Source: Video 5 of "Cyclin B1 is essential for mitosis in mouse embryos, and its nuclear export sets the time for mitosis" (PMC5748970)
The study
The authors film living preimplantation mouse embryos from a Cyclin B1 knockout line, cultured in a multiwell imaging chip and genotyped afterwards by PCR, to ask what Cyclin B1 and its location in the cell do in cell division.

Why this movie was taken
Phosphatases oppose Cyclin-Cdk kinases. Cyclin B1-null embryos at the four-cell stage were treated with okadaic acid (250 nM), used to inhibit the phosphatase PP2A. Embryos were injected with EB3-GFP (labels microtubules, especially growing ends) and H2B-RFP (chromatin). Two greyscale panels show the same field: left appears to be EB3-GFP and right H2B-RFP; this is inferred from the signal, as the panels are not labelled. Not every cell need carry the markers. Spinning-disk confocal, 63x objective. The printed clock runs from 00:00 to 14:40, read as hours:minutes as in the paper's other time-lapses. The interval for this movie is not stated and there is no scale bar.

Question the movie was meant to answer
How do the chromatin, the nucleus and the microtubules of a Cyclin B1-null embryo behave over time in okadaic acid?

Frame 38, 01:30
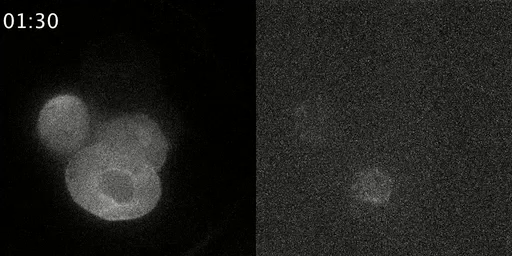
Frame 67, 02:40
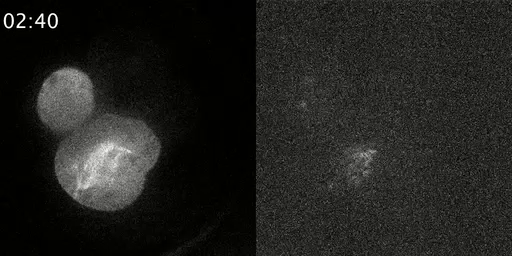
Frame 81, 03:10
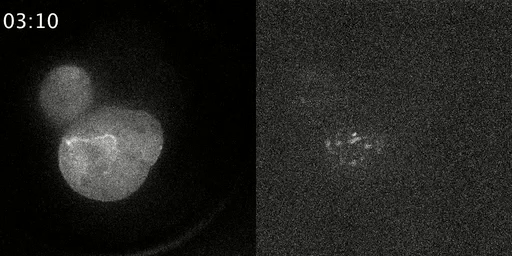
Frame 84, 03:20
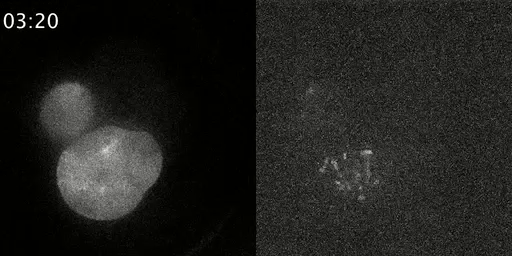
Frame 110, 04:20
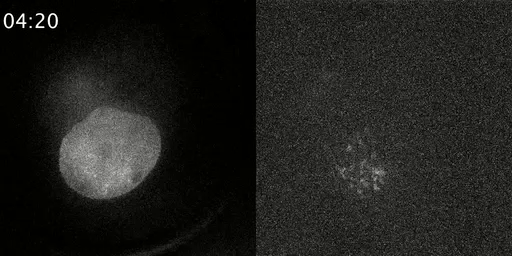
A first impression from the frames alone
The nuclear barrier seems to fail before chromosomes visibly individualise. Seen: at 01:40 EB3-GFP is no longer excluded from the nuclear region, yet H2B-RFP is still a grainy disc of about the former nuclear size. Clear clumps appear from about 02:00, and separate spots and rods only at 03:10 to 03:20. Known: in normal mitosis prophase condensation is usually visible before envelope breakdown. Inference: without zygotic Cyclin B1, phosphatase inhibition may release lamina and pore disassembly sooner than condensation, so the two programmes would differ in their dependence on Cyclin B1-Cdk1 and PP2A/PP1. H2B-RFP is noisy, and texture is already uneven at 01:30, so early condensation could be missed.

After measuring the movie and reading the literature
Weak signal may hide early chromosome condensation
In one mouse embryo cell without Cyclin B1, treated with a phosphatase inhibitor, the nucleus seems to open before chromosomes form, but the chromatin was already grainier by then, and in a sharper movie condensing chromosomes look just as blurred once the same noise is added.

The deciding test is missing: no movie of this paper shows a barrier marker with a bright histone in a null embryo under okadaic acid. What follows rests on one cell and on calibration against other movies.

The first reader saw the nuclear barrier fail at 01:40 while chromatin was still a grainy disc. The failure is real. EB3-GFP is excluded until about 01:10 (ratio near 0.7), reaches 0.86 at 01:30 and 1.17 at 01:40, while the H2B disc keeps its size and brightness, so the nucleus had not left the section. Separate clumps come later, from 02:00.

That condensation had not started is not supported. Texture above a noise-matched smooth disc rose from about 0.06 to 0.13 by 01:30 and did not jump at opening. The evidence is not clean: in a smaller central region the rise is weaker and its trend not significant, and at 01:30 the nucleus was already leaking.

Could condensing chromosomes look like this disc? In Video 3, with the same drug and bright H2B, 5 of 5 measured nuclei show threads or rods inside a round, full-size nucleus. Reduced to Video 5's signal and noise, all five pass through texture 0.11-0.15 at that stage, matching Video 5 at opening. In Video 10, a rescued null embryo without the drug, 2 of 2 nuclei are granular while Cyclin B1-Venus is still nuclear, and the degraded lower nucleus rises from 0.08 to 0.13 across opening, much as Video 5 does with the same central region (0.10 to 0.13). The noisy disc therefore cannot show absence of condensation.

Three results limit this. Video 3 has no envelope marker, and shrinkage can lag opening, since Video 5's disc stayed large for at least 20 min; only 2 of 5 nuclei condense so long before shrinking (about 90 and 150 min) that the order is fairly clear. Diffuse histone haze did not date opening either. And all four null nuclei in Video 3 became more textured (0.19-0.24) before shrinking than this cell was at opening. A lower degree of condensation at opening, and slow progress after it, remain possible.

The paper reports breakdown with incomplete condensation, and Fig. S2D labels this stage NEBD above a grainy disc. Barrier loss before visible condensation is also described in ordinary mitosis (PMC8823707).

I conclude that weak H2B signal most likely explains the apparent reversal (about 75%, inferred). The role of Cyclin B1, lamina or pores was not tested.

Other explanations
1. True reversal: the barrier fails before prophase condensation begins. About 8%. For: clear clumps come 20-50 min after opening; r<11 texture is weak before 01:30. Against: r<14 texture rise before opening, 2 of 5 nuclei in Video 3, 2 of 2 in Video 10.
2. Opening at a lower degree of condensation than usual, with slow completion afterwards. Compatible with the best explanation, about 45% that it contributes. For: texture flat at about 0.14 from 01:40 to 02:20, whereas Video 10's lower nucleus reached 0.20 within 20 min; 4 of 4 null nuclei in Video 3 peak higher before shrinking. Against: the degraded wild-type nucleus (0.14) and Video 10 nuclei (r<11 0.08) are no more textured at their last intact-looking frame.
3. Partial pore leak from 01:20 before full breakdown, about 35% that it contributes. For: EB3 ratio. Against: a shrinking nucleus and out-of-focus light could do the same.
4. Nucleus left the section at 01:40: below 3%.

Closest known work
PMC8823707 (passages opened), the nearest: in chicken cells entering mitosis the nuclear barrier is lost within minutes and before visible condensation. Same: leakage before visible condensation. Different: Cyclin B1 present, no phosphatase inhibitor, lamina still intact. So the order alone would not show uncoupling.
PMC7265243 (passages opened): human cells without B cyclins enter mitosis through PP2A:B55 inhibition; without both, they reach prophase but rarely break the envelope. Same: B cyclins against PP2A. Different: the envelope is the later step.
PMC5748970 (source): envelope breakdown with incomplete condensation in okadaic acid.
PMC13434721 and PMC10338514: abstract openings only.
Left as new: only a possible difference in degree of condensation at opening, in one cell, unproven.

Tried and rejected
Averaging frames within a time point: they are copies. Video 4 as a second case: no H2B. First texture measure with edge effects, replaced by a noise-matched null. My first report compared Video 3 at r<11 with Video 5 at r<14; this mismatch was wrong and is replaced by matched radii. Dating opening in Video 3 by nuclear shrinkage: weak, since Video 5's disc does not shrink at once. Dating it by loss of diffuse H2B haze: no clear step; the Video 10 control for it was cut off for the lower nucleus. The paper was read in the first batch, before the measurements were finished.

